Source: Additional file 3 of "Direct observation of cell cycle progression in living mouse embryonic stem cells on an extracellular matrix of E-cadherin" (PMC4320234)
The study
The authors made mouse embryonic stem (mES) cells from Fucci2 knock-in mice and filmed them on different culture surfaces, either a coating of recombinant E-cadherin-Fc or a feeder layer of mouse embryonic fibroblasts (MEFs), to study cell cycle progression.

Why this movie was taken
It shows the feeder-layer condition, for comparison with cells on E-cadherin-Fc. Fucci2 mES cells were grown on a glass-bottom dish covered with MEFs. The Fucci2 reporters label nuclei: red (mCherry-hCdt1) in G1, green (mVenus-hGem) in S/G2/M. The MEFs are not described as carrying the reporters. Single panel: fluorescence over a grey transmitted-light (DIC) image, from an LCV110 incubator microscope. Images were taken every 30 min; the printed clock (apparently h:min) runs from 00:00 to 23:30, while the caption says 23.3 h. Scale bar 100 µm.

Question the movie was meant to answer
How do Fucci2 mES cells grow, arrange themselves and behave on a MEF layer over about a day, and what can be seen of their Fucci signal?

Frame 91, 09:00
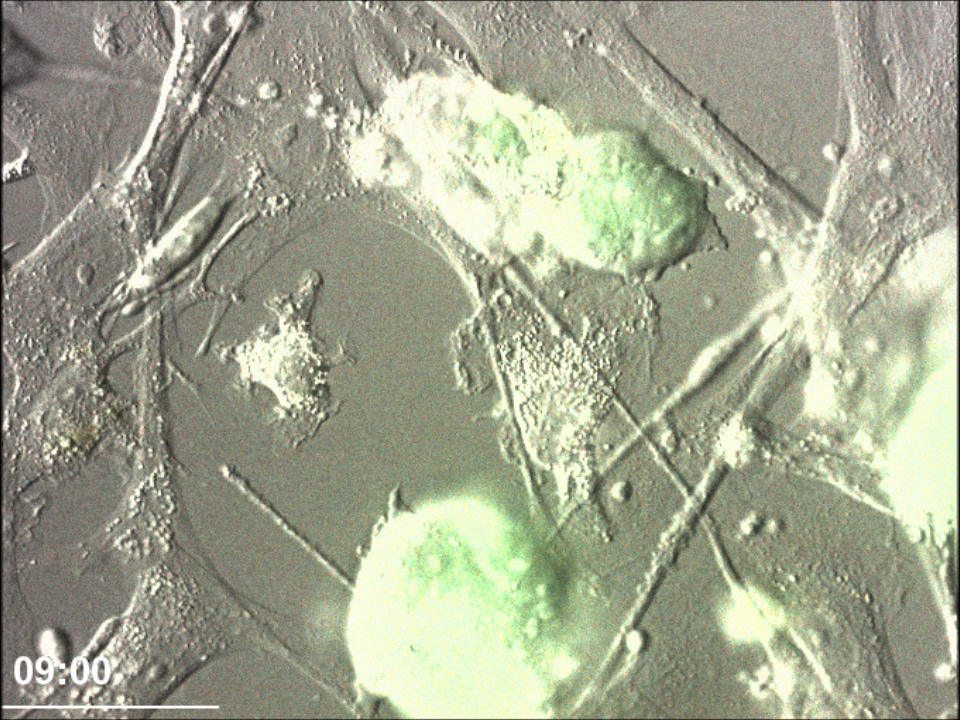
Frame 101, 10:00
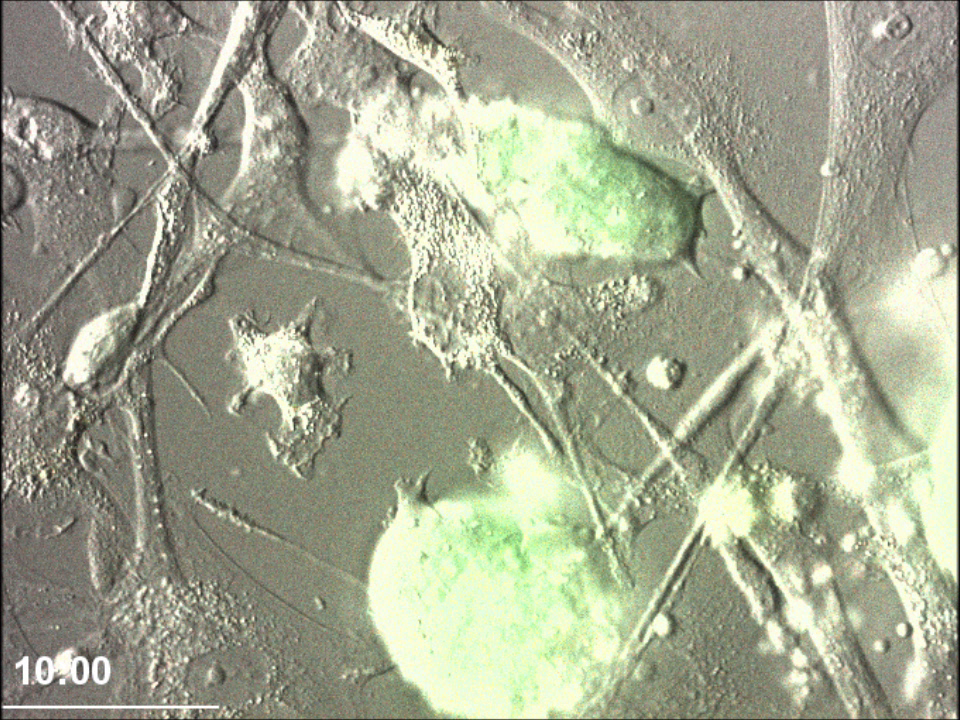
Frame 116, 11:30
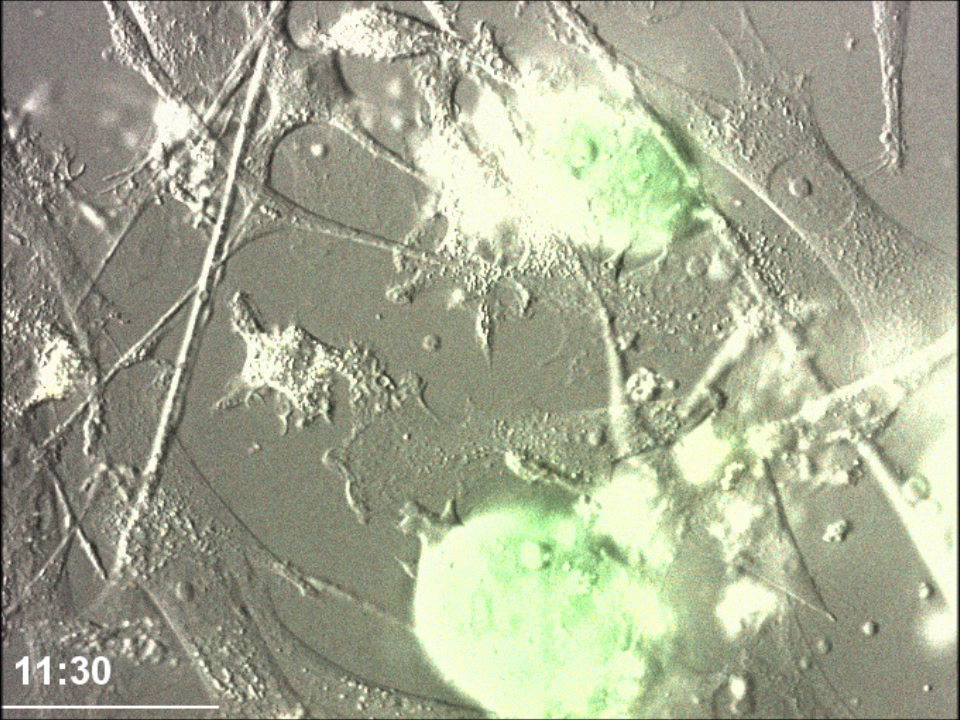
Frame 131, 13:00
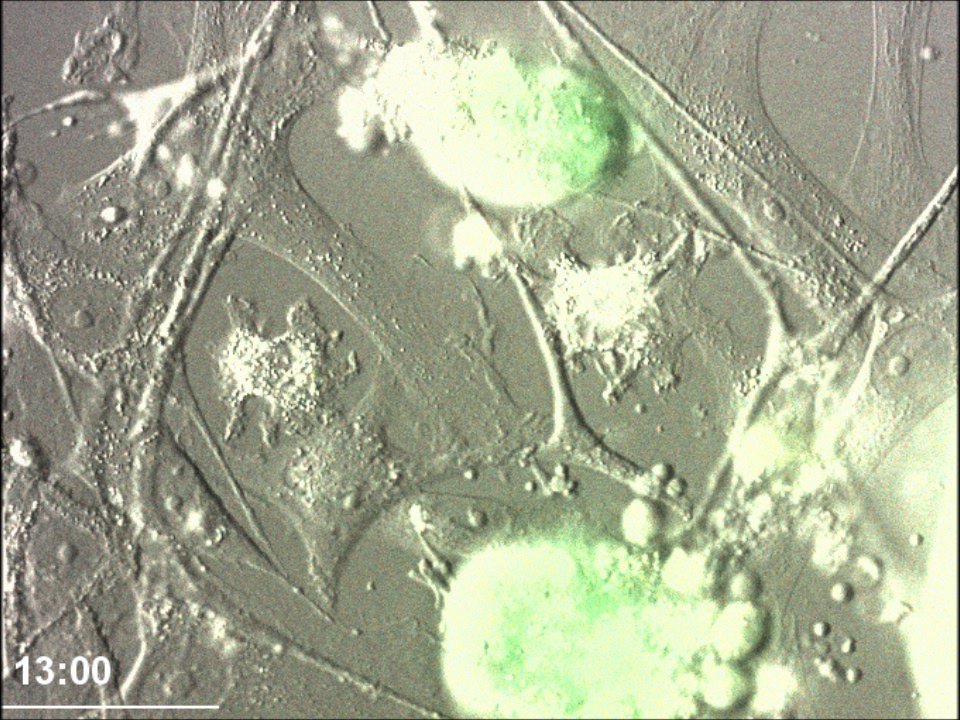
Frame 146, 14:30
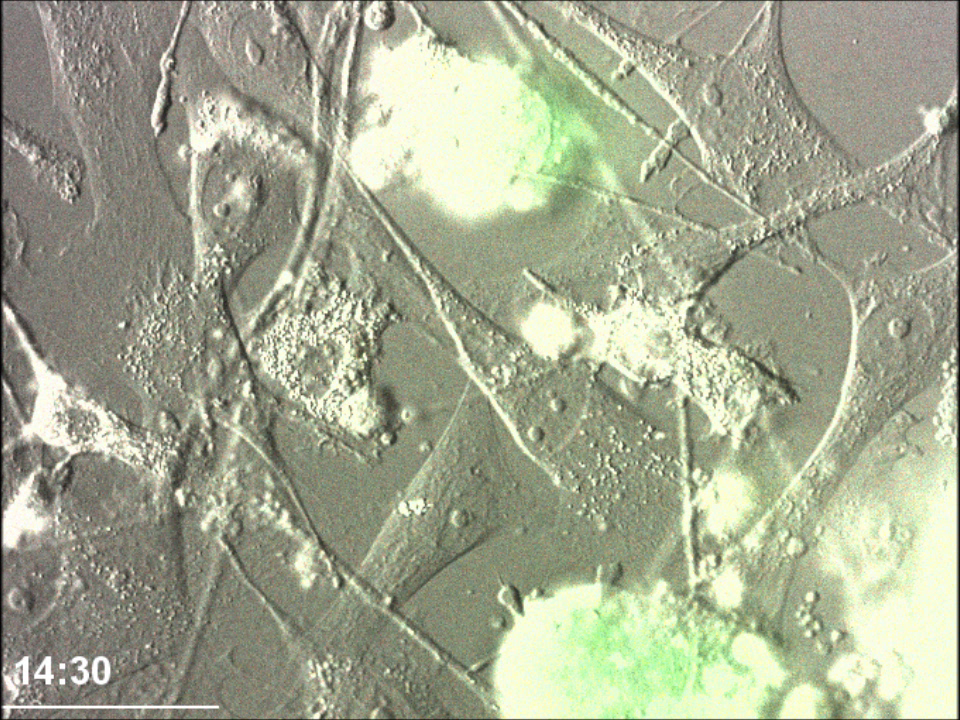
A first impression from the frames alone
Two large colonies approach each other for hours before contact, and the directed drift stops once they fuse. Seen: from 06:30 to 15:00 both visible flanks of the original large colony shift steadily toward the incoming neighbour. The trailing flank moves very roughly 80-90 µm by the printed bar, or about 10 µm/h. The neighbour moves the opposite way. Over part of this time (about 11:30-15:00) the fused pair drifts away from the incoming colony, so stage drift cannot explain the motion. After the shared margin forms (16:00-17:00) the trailing flank no longer recedes. Earlier notes treat fusion as chance contact plus adhesion. Inference: something acts across the gap, such as contraction of the shared feeder network, strain-guided crawling or a diffusible cue. Feeder tension is the simplest. The large colony is cut off by the field edge, so its centroid is unknown.

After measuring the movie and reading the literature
One stem cell colony drifts, then merges
One mouse stem cell colony slid about 90-100 µm across its feeder layer and merged with a bigger colony that hardly moved sideways toward it, while another colony in the same view moved away, so this single event does not show that colonies attract each other.

The claim is that two large mouse ES colonies on feeders approached each other for hours before contact, implying something acting across the gap. The tests that would show this (many pairs, a wide field with beads, perturbing the feeders) cannot be run on this movie, which holds one such approach.

What is seen is real movement of one colony. From 06:30 to 14:30 its trailing flank moved right by 87 µm (10.6±0.5 µm/h) and its fitted centre by 104 µm. Growth cannot make a trailing flank retreat. Stage drift cannot explain it: a non-green cell had no net sideways movement and the upper colonies moved the other way. After the two masses joined, at about 15:00 rather than 16:00-17:00, the flank stopped and then reversed.

The mutual part does not hold. The neighbour's margin moved toward the colony at only about 2-6 µm/h, depending on how it is measured; its clear motion was downward, at 20 µm/h, in parallel with the original colony. Of two resident colony groups, one moved toward the newcomer and one moved away.

Several measurements go against a chance meeting. Clean rightward movement began at about 07:30-08:00, close to when the neighbour came into view; the shift before that is mostly the colony rounding up after an earlier fusion. Both long runs of this colony, leftward at 01:30-05:00 and rightward later, ended in fusion with another colony. A heavy neighbour could also stay still while a lighter colony is pulled in. In a field where colonies keep coalescing, these patterns are also expected without attraction.

The best reading, at about 55%, is movement on a restless feeder layer, by crawling or feeder drag, followed by contact and adhesion. Feeder tension specifically joining this pair remains open, at about 25%: processes lie in the gap and attach to the colony, but none was seen to shorten with a colony on each end. The cause is untested.

The other movies do not help: two show scattered cells without feeders and the third gave one usable frame. The source paper uses this movie only to say that dense colonies hide single cells, and its one figure of the feeder condition shows stills. The nearest paper opened reports that mouse ES colonies constantly merge, without feeders; movement of whole human ES colonies is also in print. What is left is one measured run on feeders, which is of low interest.

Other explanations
1) Feeder tension drawing this pair together (about 25%). For: processes and debris in the gap; 2 of 2 runs ended at a partner; onset near the neighbour's entry. Against: neighbour's x speed near zero; upper colony moves away; no process seen to shorten with a colony at each end. Not excluded.
2) Diffusible cue or other action across the gap (about 5%). No measurement bears on it; same evidence as 1.
3) Flank shift from growth plus uptake of loose bright cells and rounding (contributes; about 5% as main cause). Radius grows 3 µm/h, yet the trailing flank recedes 10.6 µm/h. Rounding explains most of the shift before 07:30, not the later run.
4) Stage or field drift (under 3%). Against: the star cell's net x is zero and the upper colony moves oppositely.
5) Geometry: a round colony sliding out of the lower edge shifts its flank at fixed rows (about 5%, late only). The fitted centre moves right at 15.5±1.5 µm/h in 06:30-11:00, before most of this loss.

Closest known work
Nearest opened: PMC3436831 (keyword passages). Mouse ES colonies by time-lapse; fusion is called frequent and colonies 'constantly merge, absorb and emit cells'. Same: mES colonies move, deform and merge. Differs: no feeders; no test of mutual approach in the passages read. Left as new: only one measured run (about 90-100 µm) on feeders ending in fusion.
PMC4743914 (passages): centroid displacement and MSD of whole human ES colonies; no approach test in the passages read.
PMC6814789 (passages): colony merging by growth and proximity; cell approach within about 150 µm, suggested to weaken as colonies grow.
PMC5428844 (passages): directed movement of single hESCs less than about 150 µm apart; pairs separate, or separate then approach.
PMC4110749 (passages): density raises single hESC motility.
PMC4607978 (abstract opening only): 3D tumour clusters coalesce faster than random, modelled as chemotaxis; a lead, not opened.
PMC7387529 (abstract opening only): spheroid fusion after contact.

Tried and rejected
An argument that the colony set off three hours before the neighbour appeared was dropped: the a check tracks show that the 05:00-07:30 flank shift is mostly rounding after an earlier fusion. Out-of-focus bright bodies at the right edge from 00:30 to 05:30 may also mean that a partner was near, so the neighbour's first approach cannot be timed.
Whole-field drift by tile matching: few tiles matched, not used. First neighbour segmentation failed at the frame border, redone. Star-cell centroid is noisy (10.0, 11.5, 14.5 h pulled by nearby texture; y -7.0±2.1 µm/h at 11:30-14:30), used only to bound x drift. The neighbour is cut by the frame and saturated, so no centroid or true separation. No statistical test is possible with one pair.

